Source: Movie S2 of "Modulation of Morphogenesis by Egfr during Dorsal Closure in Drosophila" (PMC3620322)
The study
The authors alter Egfr signalling in Drosophila embryos, in the whole embryo or in chosen tissues, and examine the epidermis and the amnioserosa, an extra-embryonic single layer of large flat epithelial cells that spans the dorsal opening in the epidermis before dorsal closure. They use cuticle preparations, stained fixed embryos and live imaging.

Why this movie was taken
It is the control for movies of Egfr mutant embryos. One living embryo carries Ubi-DEcadherin-GFP (label in frame), with no Egfr mutation listed; the GFP-tagged E-cadherin, shown in grey, outlines cells. It is filmed around the stage of germband retraction, which precedes dorsal closure. Single panel, 60 frames, time-lapse confocal microscopy with a 20X objective, embryo mounted in a hanging drop to avoid compression. Frame interval, total duration and embryo orientation are not stated; no clock or scale bar is visible in the first and last frames.

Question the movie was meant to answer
In an embryo without Egfr mutation, what happens to the amnioserosa, its cells and the neighbouring epidermis over this period?

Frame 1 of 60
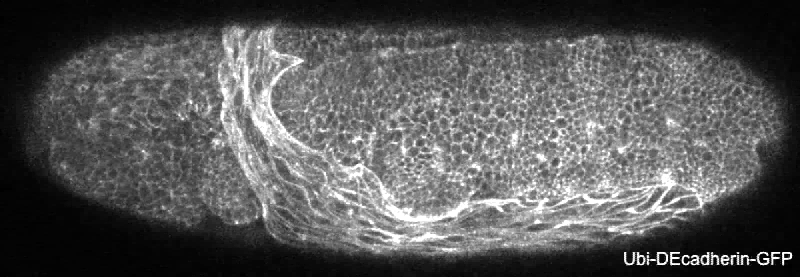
The embryo is at or near full germband extension, with the future trunk still folded over its back. Two joined epithelia share this surface: the germband, which will form segmented epidermis, and the amnioserosa, a non-dividing sheet of thin cells. DE-cadherin-GFP sits at their adherens junctions, so it reports cell outlines and where junctions are dense. During retraction, the tail end normally travels back to the posterior pole and the amnioserosa unfolds to cover the dorsal side. Other work shows that germband cells change shape and that amnioserosa cells shorten along their long axis, pulling on the tail, with integrin-based contact between the two tissues also contributing.

Here the small, roughly polygonal epidermal cells of the folded germband fill most of the surface behind the head. Its caudal edge lies just behind the head, where the amnioserosa crosses as a narrow band and then bends back along the flank. Amnioserosa cells are drawn into long, aligned spindles, crowding their junctions into bright streaks. A pointed amnioserosa extension reaches onto the germband's end, possibly a site of attachment or traction.

This control will show whether, with Egfr intact, the sheet stays continuous and its cells shorten and broaden as the tail retreats. One still cannot tell whether retraction has begun.

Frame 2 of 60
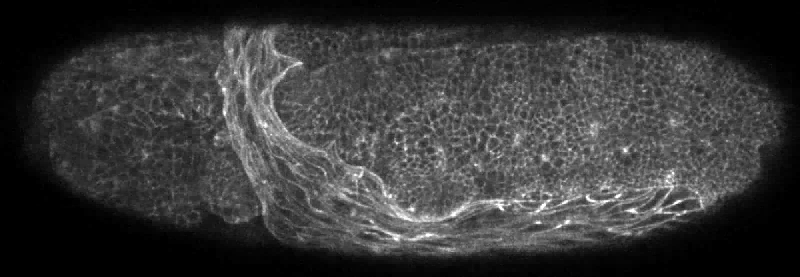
The amnioserosa holds its arrangement over this interval. The caudal edge of the germband still lies just behind the head, the pointed extension keeps its place, and the spindle-shaped cells along the flank have not measurably shortened, so the sheet is probably still held stretched around the folded germband. The trunk epidermis may already be creeping: cadherin-dense spots across the germband all shift very slightly tailward, by less than half a percent of the embryo's length, and farther than the head does. One interval is too short to call this retraction.

DE-cadherin-GFP is dimmer in head, germband and amnioserosa alike, and the empty background darkens with them, so this is a change of image scaling rather than bleaching or junction disassembly.

The compact, cadherin-dense spots persist among the germband cells. These could be places where epidermal cells constrict their apices and crowd their junctions, as in the tracheal pits that form at this stage, but their identity cannot be settled from outlines alone.

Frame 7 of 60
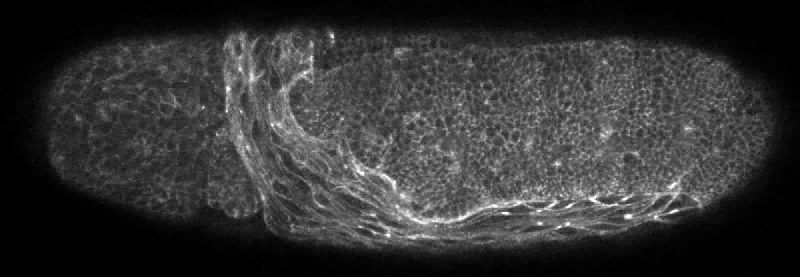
Germband retraction appears to have begun. The tail end of the germband has edged away from the head while the amnioserosa's head-side border has hardly moved, so the amnioserosa band crossing between them is wider. The shift builds up gradually over the interval rather than in one jump. Within the band and at its bend, the junction streaks spread apart and wider cell interiors open between them, so these amnioserosa cells are broadening across their long axis. Along the flank they remain long spindles, so any shortening there is not yet evident.

The amnioserosa's pointed extension gains a second point and becomes a broader front over the germband's end, advancing slightly tailward. This revises the idea of a fixed grip: the contact is being remodelled. Other work describes amnioserosa protrusions over the germband that depend on integrin, and this is probably similar, but outlines alone cannot separate active spreading from being carried by the retreating tail. The sheet stays continuous throughout.

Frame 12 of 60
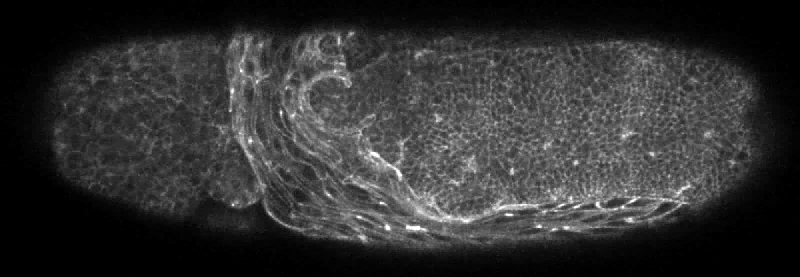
Retraction continues gradually. The tail end of the germband moves further from the head while the amnioserosa's head-side border barely shifts, so the band between them keeps widening and its cells open out further at the bend. The bend itself has moved tailward, which means the flank stretch of amnioserosa is becoming shorter, although its cells are still slender spindles.

The amnioserosa margin now forms a deeper cup around the tail end. Its hooked lip travels tailward farther than the base of the cup, so this part of the margin is not simply keeping pace with the tissue at the cup's base. That favours local spreading over the germband, though uneven stretching could contribute. Nearby, an amnioserosa finger with cadherin along both sides lengthens, then tilts from crosswise toward the tail, and a thin branch appears farther along the front. These are probably actin-driven cell extensions making contact with the epidermis, but actin, integrin and force are not shown. The sheet remains continuous.

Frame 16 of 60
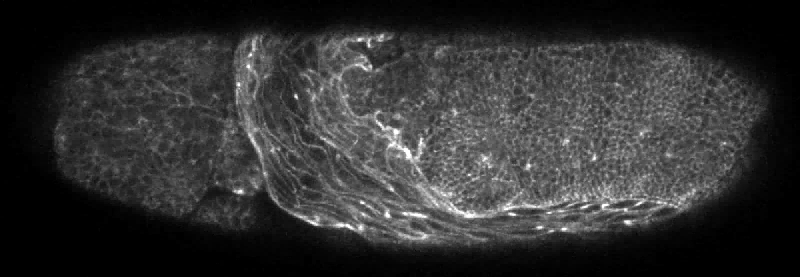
Retraction keeps a steady pace: the germband's tail end withdraws in small, similar steps while the amnioserosa's head-side border shifts only slightly, so the sheet between them widens. Its cells expose larger interiors bounded by wavy junctions, consistent with stretched cells relaxing into broader shapes, though tension is not measured. The bend moves tailward again, shortening the flank stretch, where cells remain slender.

The cup margin reverses its earlier trend. Its base now moves tailward faster than its hooked lip, making the cup shallower, so the lip's earlier lead was temporary and is weaker evidence for sustained local spreading. The nearby amnioserosa finger lengthens further, tilts toward the tail, then fades, leaving a short, curled, cadherin-rich edge. This suggests a transient extension that retracted or merged with the margin, although leaving focus is possible. The adjacent front gathers into bright, branching clumps, probably junctions crowded by folding or contraction as contact with the epidermis is remodelled. No tear is evident in the sheet.

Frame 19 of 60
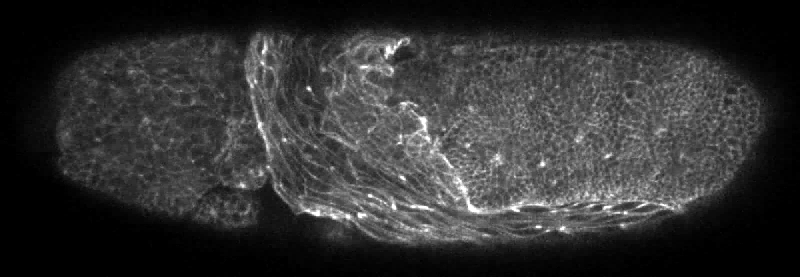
Retraction continues, and along the tail-end margin the amnioserosa front now gains ground on the germband. The front's cadherin-rich clumps travel tailward about twice as far as the cadherin-dense spots among nearby epidermal cells, and nearly close the gap to a small side branch that moves with the epidermis. This renews support for local spreading over the germband, although epidermal cells compressing or tucking beneath the edge could look the same.

The front also fills in. A thin extension first appears beside the curled edge, then becomes a loop, and finally a broad cadherin-rich border. Meanwhile, faintly outlined amnioserosa cells occupy much of the former cup, leaving a small notch under the hooked lip. Probably neighbouring protrusions join into a more even margin, distributing contact with the epidermis.

The bend moves tailward only about as far as the epidermal spots, so the front becomes steeper. Flank cells remain slender, and no tear is evident within the visible sheet.

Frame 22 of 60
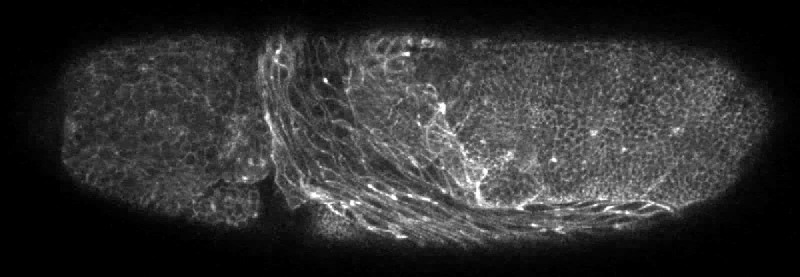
Retraction continues at its recent pace, and the amnioserosa front on the germband is being rebuilt from a sharp, cadherin-dense line into a broader zone of rounded outlines. The straight part of the line breaks up first, a rounded lobe then bulges over the epidermis beside the bend, and larger meshes remain behind the border. Probably marginal cells that were bunched up are flattening and spreading, although an unfolding edge could look the same. The cadherin-rich clump still outpaces nearby epidermal spots, but only modestly, while the bend moves no farther than they do, so the front keeps steepening.

Along the flank, lens-shaped interiors show more clearly between junctions, hinting that these spindle cells are starting to widen. Small epidermal cells also emerge beyond the amnioserosa near the head, while the hooked lip slips from view at the opposite edge. Head and trunk landmarks shift the same way, so the embryo is rolling slightly, and neither flank widening nor lip retraction is certain. The visible sheet remains continuous.

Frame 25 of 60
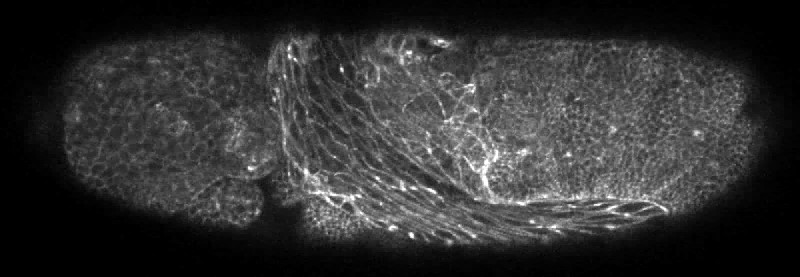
Retraction continues, with the amnioserosa's front on the germband opening out as its flank stretch shortens. The flank shortens at both ends: the bend moves tailward and the far tip draws back slightly toward the head. Lens-shaped interiors between its junctions widen, so these spindle cells may be shortening and broadening. Head and trunk both keep shifting sideways as before, however, so the embryo is still rolling, and a changing view of the curved flank could account for part of the widening.

At the front, the cadherin-dense node moves tailward about twice as far as the epidermal spots, and also away from the bend, stretching the front. Beside it, a short junction segment becomes a long, thin arc around a wide interior. A marginal cell is probably flattening or spreading over the epidermis, although a border tilting into focus could look similar.

The amnioserosa's head-side border also keeps shifting tailward, farther than the adjoining head tissue, so part of the band's retreat from the head is shared by both of its edges. A dark gap near the tail end could be the hindgut opening or a fold; no tear is evident elsewhere.

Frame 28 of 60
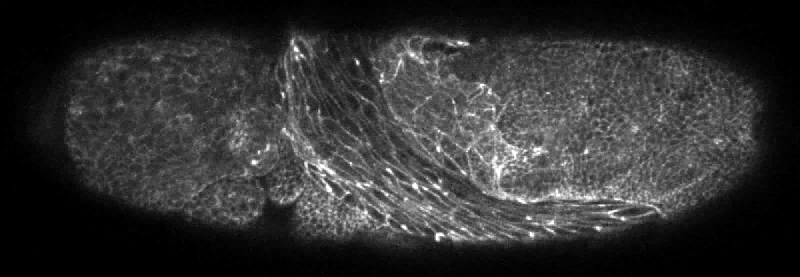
Retraction continues: the germband's tail end moves steadily away from the amnioserosa's head-side border, which shifts only about half as far, so the band between them widens. The bend follows tailward while the far tip barely draws back, shortening the flank stretch mainly from the bend. Flank cells remain slender, so broadening there gains no further support.

The clearest remodelling is at the amnioserosa's head-side corner. Its squared, cadherin-rich edge quickly becomes oblique, then settles into a bundle of crowded junctions, while more small epidermal cells appear beyond it. Neighbouring head lobes move little, so rolling alone is a poor explanation. The sheet is probably drawing off the epidermis or straightening its edge under tension, although epidermal advance or a focus change could contribute.

On the germband, the front's cadherin-dense node no longer outpaces the epidermal spots, moving tailward as far as they do or slightly less. Its earlier lead was therefore temporary, and sustained spreading is no longer supported. The visible sheet remains continuous.

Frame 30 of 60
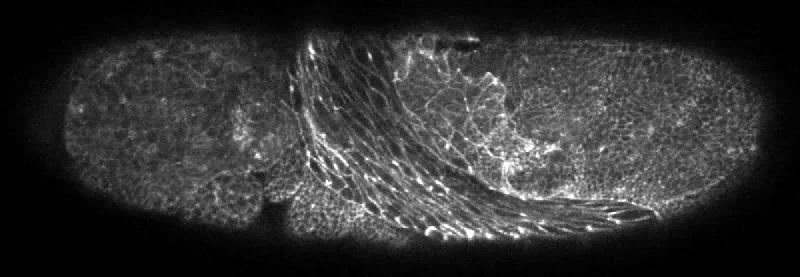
Retraction continues, and the newest remodelling lies along the amnioserosa's head-side edge. The inner bundle of amnioserosa junctions there now moves tailward about as far as the margin at the germband's tail end. The outermost junctions move only about half as far, and the corner against the anterior epidermis barely moves. The band's interior is therefore carried along more than widened, while the crowded edge splits into separate strands with a dark cell interior between them. Near the corner, lens-shaped interiors also open. Probably the edge cells, held at their epidermal contacts, are drawn apart by the receding tissue and flatten, although bunched junctions unfolding would look similar.

The bend edges tailward while the far tip stays almost fixed, so the flank stretch keeps shortening, still with slender cells. Trunk landmarks also drift slightly sideways, and more epidermal cells emerge beyond the flank. Some apparent opening there may therefore come from trunk rolling. The visible sheet remains continuous.

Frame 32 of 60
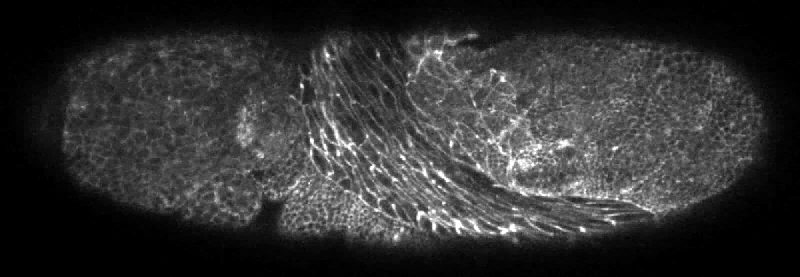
Retraction continues, with the amnioserosa still being carried tailward more than widened. The inner junction bundle on its head side moves about as far as the margin at the germband's tail end, while the outermost rim moves less. The strain is therefore taken up in the rim, where cell interiors stay open between separated strands.

The newest change is along the flank's outer edge. The cadherin-rich cell ends there draw inward, spread into a scalloped row, and expose more small epidermal cells. Trunk landmarks shift sideways far less, so rolling alone is a poor explanation. The edge is probably contracting or being pulled in as its cells shorten, although the curved surface coming into focus could contribute. The flank's far tip also draws slightly toward the head, supporting shortening, but its cells remain slender.

On the germband, the front's cadherin-dense node again lags the epidermal spots, so the epidermis is slipping ahead of it or stretching, rather than being overrun. The visible sheet remains continuous.

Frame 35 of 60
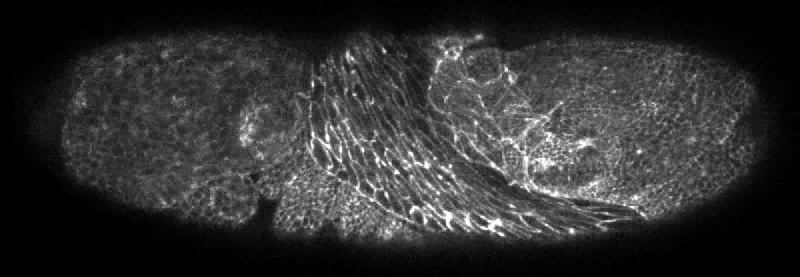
Retraction continues, and the stretched flank of the amnioserosa shortens more clearly. Its bend keeps moving tailward while its far tip, still at first, then pulls back toward the head. Epidermal landmarks drift little sideways, so rolling is an unlikely cause; the spindle cells are probably shortening, though they remain slender. The crossing band also widens, since its tail-end margin advances much farther than its head-side rim.

On the germband, a fine lattice of small epidermal cells shows within a large polygonal outline between the front's node and the bend. This supports the thin amnioserosa overlying the epidermis, although projected depth could superimpose them. The node still lags the epidermal spots, so overlap need not mean active advance; the germband may be sliding out from beneath.

Near the tail end, a rounded outline with a scalloped, cadherin-rich border appears rather abruptly and then persists. It may be a flattened amnioserosa lobe or bulging epidermis coming into focus. The visible sheet shows no tear.

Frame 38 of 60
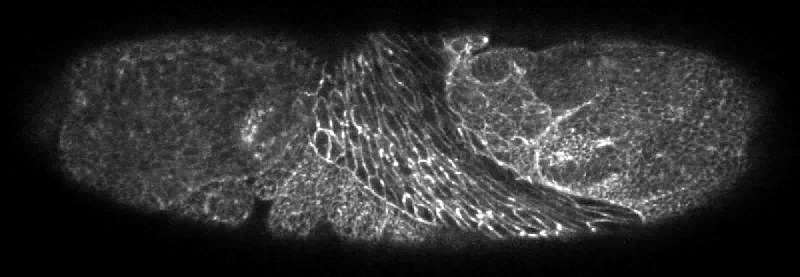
Retraction continues, and the amnioserosa is relaxing most clearly at its head-side rim. Crowded lens-shaped cells there open into larger polygons, one nearly round, while their boundary with the anterior epidermis becomes a smoother, cadherin-rich line. Probably these cells are shortening and flattening as their tissue border is pulled even, although better focus could sharpen it. The rim shifts about half as far as the tail-end margin, so the crossing band widens. The flank's far tip stays nearly still as the bend approaches, shortening that stretch.

On the germband, the epidermal spots move tailward farthest. The tail-end margin covers only about three-quarters of their distance, the node somewhat less, and the rounded outline less than half. This graded lag fits the epidermis sliding out from beneath overlying amnioserosa. An oblique cadherin-rich line from the node, however, lengthens progressively, its tip advancing about twice as far as those spots. It could be a spreading amnioserosa edge or a deepening epidermal fold. No tear is evident.

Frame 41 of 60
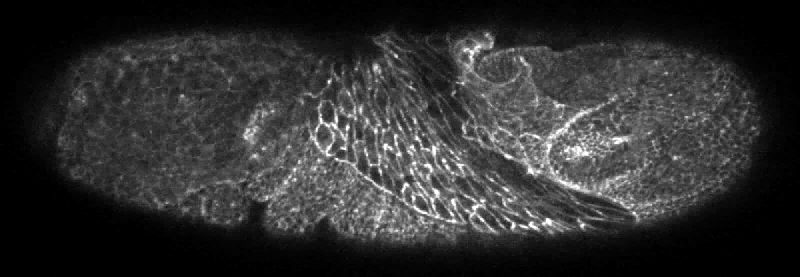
Retraction continues, and amnioserosa relaxation is spreading inward from the head-side rim. A second cell beside the nearly round one opens into a broad polygon, and neighbouring rows behind them become shorter, wider meshes. Cells nearer the germband remain slender, so shortening is probably graded across the sheet. The smooth boundary with the anterior epidermis lengthens tailward, exposing more small epidermal cells, while the flank's far tip pulls back toward the head. The bend advances to meet it, so the flank stretch shortens from both ends.

On the germband, the node's sharp angle rounds into a continuous, cadherin-rich arc around the epidermal spots. The arc's upper limb keeps pace with them, but the node itself covers only about two-thirds to three-quarters of their distance. This fits a border under tension straightening out, or an epidermal fold being drawn along with the epidermis; it gives no support for active spreading there. Along the tail-end margin, the single edge separates into small, lens-shaped outlines, probably crowded marginal cells unfolding, although a focus change could contribute. No tear is evident.

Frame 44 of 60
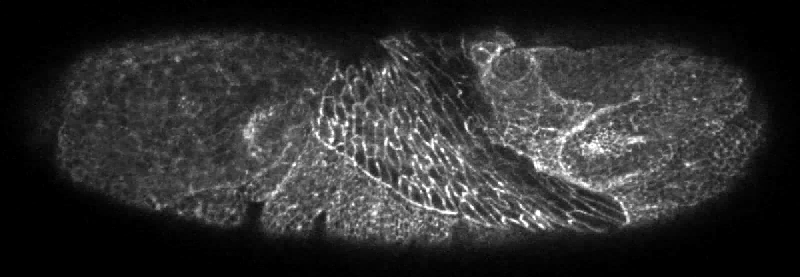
Retraction continues, and shortening now clearly reaches the far tip of the amnioserosa's flank stretch. The tip draws back toward the head in small, similar steps and changes from a point to a blunt end, while its slender cells open broader interiors. Probably these last spindle cells are shortening and flattening. More of the head-side rows become short polygons, though the nearly round cell narrows again, so relaxation is not uniform. The boundary with the anterior epidermis edges dorsally while the head does not follow, so whole-embryo rolling is a poor explanation; the sheet is probably narrowing there.

On the germband, the arc from the node extends into an almost closed oval around the dense cluster of epidermal spots and nearly keeps pace with it, favouring an epidermal structure over a spreading amnioserosa edge. This is probably the primordium of the posterior spiracle, which in other work forms in the last abdominal segment as an invaginating chamber inside a ring of stigmatophore cells (PMC10504328). The rounded outline moves less far than the spots. The large-celled mesh, however, pushes a scalloped corner tailward faster than the spots, nearly closing the gap to the oblique line. That could be local amnioserosa spreading, or epidermis tucking beneath it. No tear is evident.

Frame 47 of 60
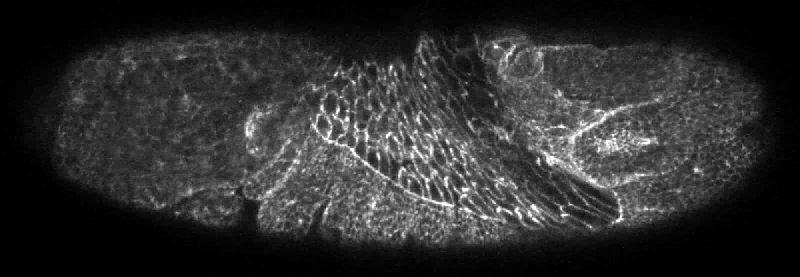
Retraction continues, and the germband's tail end appears to be slipping out from beneath amnioserosa that overlapped it. The tail-end margin moves tailward farther than a cadherin-rich amnioserosa strand beside it; once at the edge, that strand is now surrounded by amnioserosa. On the germband, large outlines fade and a finer epidermal lattice dominates. The scalloped corner no longer outpaces the epidermal spots, so local spreading there was not sustained.

Between the tail end and the head, broad polygonal amnioserosa cells become visible where slender outlines dominated. Relaxation has therefore probably reached the germband side of the sheet as well, although focus may help reveal it. The band's head-side edge there shifts tailward mostly in one early step, its cells standing more crosswise. The head barely moves, so rolling does not explain this; the edge may have let go or folded, or its outermost cells may have left the focal plane.

The flank tip, still at first, draws back as the bend advances, shortening this stretch from both ends. The smooth, cadherin-rich boundary with the anterior epidermis also extends farther tailward. No tear is evident.

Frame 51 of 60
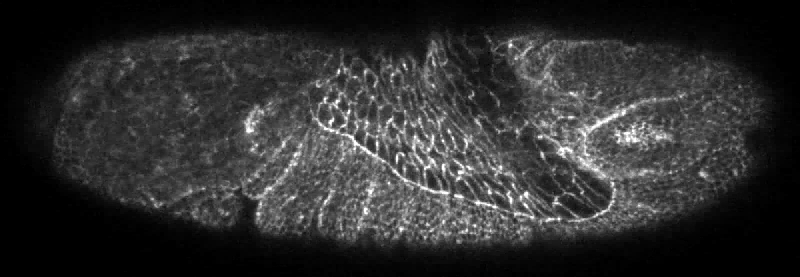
Retraction continues, and the amnioserosa's flank stretch is changing from a band of spindles into a rounded lobe of short cells. Its blunt far tip becomes a smooth arc as it draws back toward the head, while slender cells there gradually become broader, irregular polygons. Cell shortening has therefore probably reached this last stretched region.

The cadherin-rich boundary with the epidermis now runs unbroken around that tip, and it moves dorsally about as far as the tip draws back, uncovering more epidermis. The head stays in place, so this is not the whole embryo rolling; the flank epidermis is probably being drawn dorsally as the sheet narrows, and tension along the border could smooth the line. In the anterior epidermis, notches between segments become clearer stripes, probably segmental grooves coming into view or deepening.

On the germband, the node again lags the epidermal spots slightly, and the oval around them loses its sharp far side as it turns over the curved surface, or flattens; the cluster inside stays compact. Beside the bend, a crowded clump at the front opens into small loops, suggesting marginal cells unfolding. No tear is evident.

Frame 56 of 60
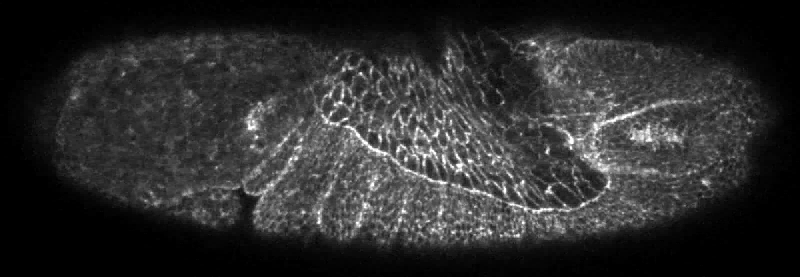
Retraction continues more slowly, and the amnioserosa is unfolding at the bend where its margin turned back along the flank. The front beside the bend moves tailward and away from the flank's far edge, while that blunt tip draws back only slightly. The margin between the tail end and flank is therefore less sharply indented, and broad, faintly outlined amnioserosa cells fill more of this region. Probably marginal cells are flattening as the germband withdraws, though better focus could reveal some outlines.

The front closes on the node as the germband's tail end keeps receding. The node again lags the epidermal spots slightly, while the spots stay a compact cluster, and tailward-aligned streaks mark the epidermis between front and node; that tissue may be folding or being stretched.

Short polygons extend inward from the head-side rim, and broad cells now border the germband, so the remaining slender cells lie in an oblique band between the two. Along the flank, the cadherin-rich boundary moves dorsally and uncovers more epidermis with clearer segmental stripes. The head shifts far less and the tail epidermis the other way, so rolling explains little of this. No tear is evident.

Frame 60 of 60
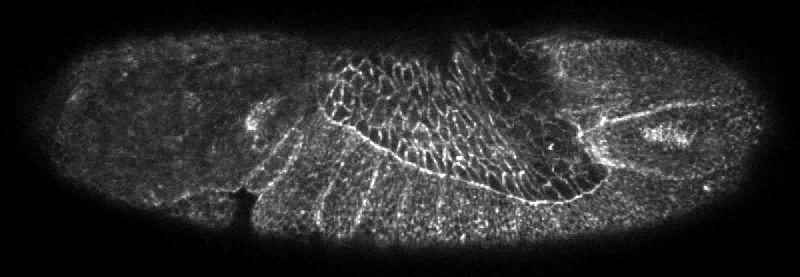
Retraction is still under way, though slowly, as the movie ends: the germband's tail end keeps withdrawing, and the amnioserosa margin beside the bend straightens behind it. The front there advances in small steps, nearly as far as the epidermal spots. The node moves early and then nearly stalls, so the gap between them narrows. A cadherin-rich strand linking front and node becomes clearer, so margin and oblique line now form a V around the dense cluster, the probable posterior spiracle. This probably reflects the overlap being used up as marginal tissue is pulled taut or an epidermal fold meets the border.

The flank's blunt tip shifts mainly dorsally, with the border and neighbouring epidermis. The head does not follow, so this is a movement of the flank rather than rolling, probably as the sheet narrows.

Across the movie, this embryo without an Egfr mutation keeps a continuous visible amnioserosa. Its spindle cells become shorter and broader first at the head-side rim, then farther inward, and later also beside the germband and in the flank lobe, leaving the most slender cells in an oblique band between. Sustained spreading was not established.

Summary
Germband retraction couples two epithelia: as the folded trunk moves tailward, the amnioserosa stretched around it unfolds over the dorsal side. DE-cadherin-GFP shows junctions, not force. The frame interval is unknown, so times are frame numbers.

At frame 1, amnioserosa cells are long spindles with crowded junctions, and the germband's tail end lies just behind the head. Retraction is evident by frame 7 and continues to frame 60. It starts slowly, is about two and a half times faster around frames 28 to 38, and slows again by the end; a landmark in the last segment travels about a third of the embryo's length. From frames 7 to about 35, the amnioserosa margin over the germband remodels, with transient extensions and large outlines overlying small epidermal cells. From about frame 38, head-side amnioserosa cells open into short polygons, and this change moves inward; broad cells appear beside the germband by frame 47, and the flank stretch shortens into a rounded lobe by frame 51. The boundary with the epidermis becomes smooth and cadherin-rich, while segmental stripes appear in the epidermis. By frame 60, the amnioserosa is a broad sheet, though retraction is still under way. Probably cell shortening and tissue withdrawal proceed together; which one drives the other is not shown.

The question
The movie answers this clearly for tissue shape, partly for mechanism. With no Egfr mutation, the amnioserosa stays continuous wherever visible, whereas in a companion movie of an Egfr mutant its outlines break up while the germband is still extended. Its cells change from spindles (frames 1 and 19) to mostly shorter, broader shapes (frames 44 and 60), first at the head-side rim, later beside the germband, with an oblique band of slender cells left between. The germband's tail end retreats throughout (frames 1, 19, 30, 44, 60), and the flanking epidermis forms a smooth border and segmental stripes (frames 44 and 60). The embryo rolls until about frame 31, which exposes some of that epidermis; afterwards the head holds still while the flank border keeps moving dorsally, so this later part belongs to the tissue. The movie does not show completed retraction, dorsal closure, cell death, forces or what Egfr contributes. One embryo cannot show normal variation.

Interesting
1. Amnioserosa probably overlaps the germband transiently (frames 19 to 47), perhaps gripping it. This fits the "dorsal bridge" of amnioserosa cells that other work describes folding over the germband's end and touching it with integrin- and laminin-dependent lamellipodia (PMC9574642). Overlap is moderately certain, active spreading uncertain: the front outran the epidermis only until about frame 25 and then mostly lagged it. Optical cross-sections with amnioserosa-specific membrane and actin markers, with and without integrin function, would separate spreading from passive sliding.

2. Amnioserosa cells shorten in a graded way, head-side rim first, then also beside the germband (frames 38 to 60). The pattern is fairly certain, its cause unknown: early release from stretch or differences in cell contractility. Cell tracking with laser cuts at the rim, middle and germband side, plus myosin imaging, could distinguish these.

3. The amnioserosa–epidermis boundary becomes a smooth, cadherin-rich line (frames 38 to 60), before dorsal closure. It may be a border under tension, foreshadowing the actin cable known from dorsal closure. Smoothing is clear but tension is a guess, and focus may contribute. Live actin and myosin reporters and recoil after laser cuts would test it.

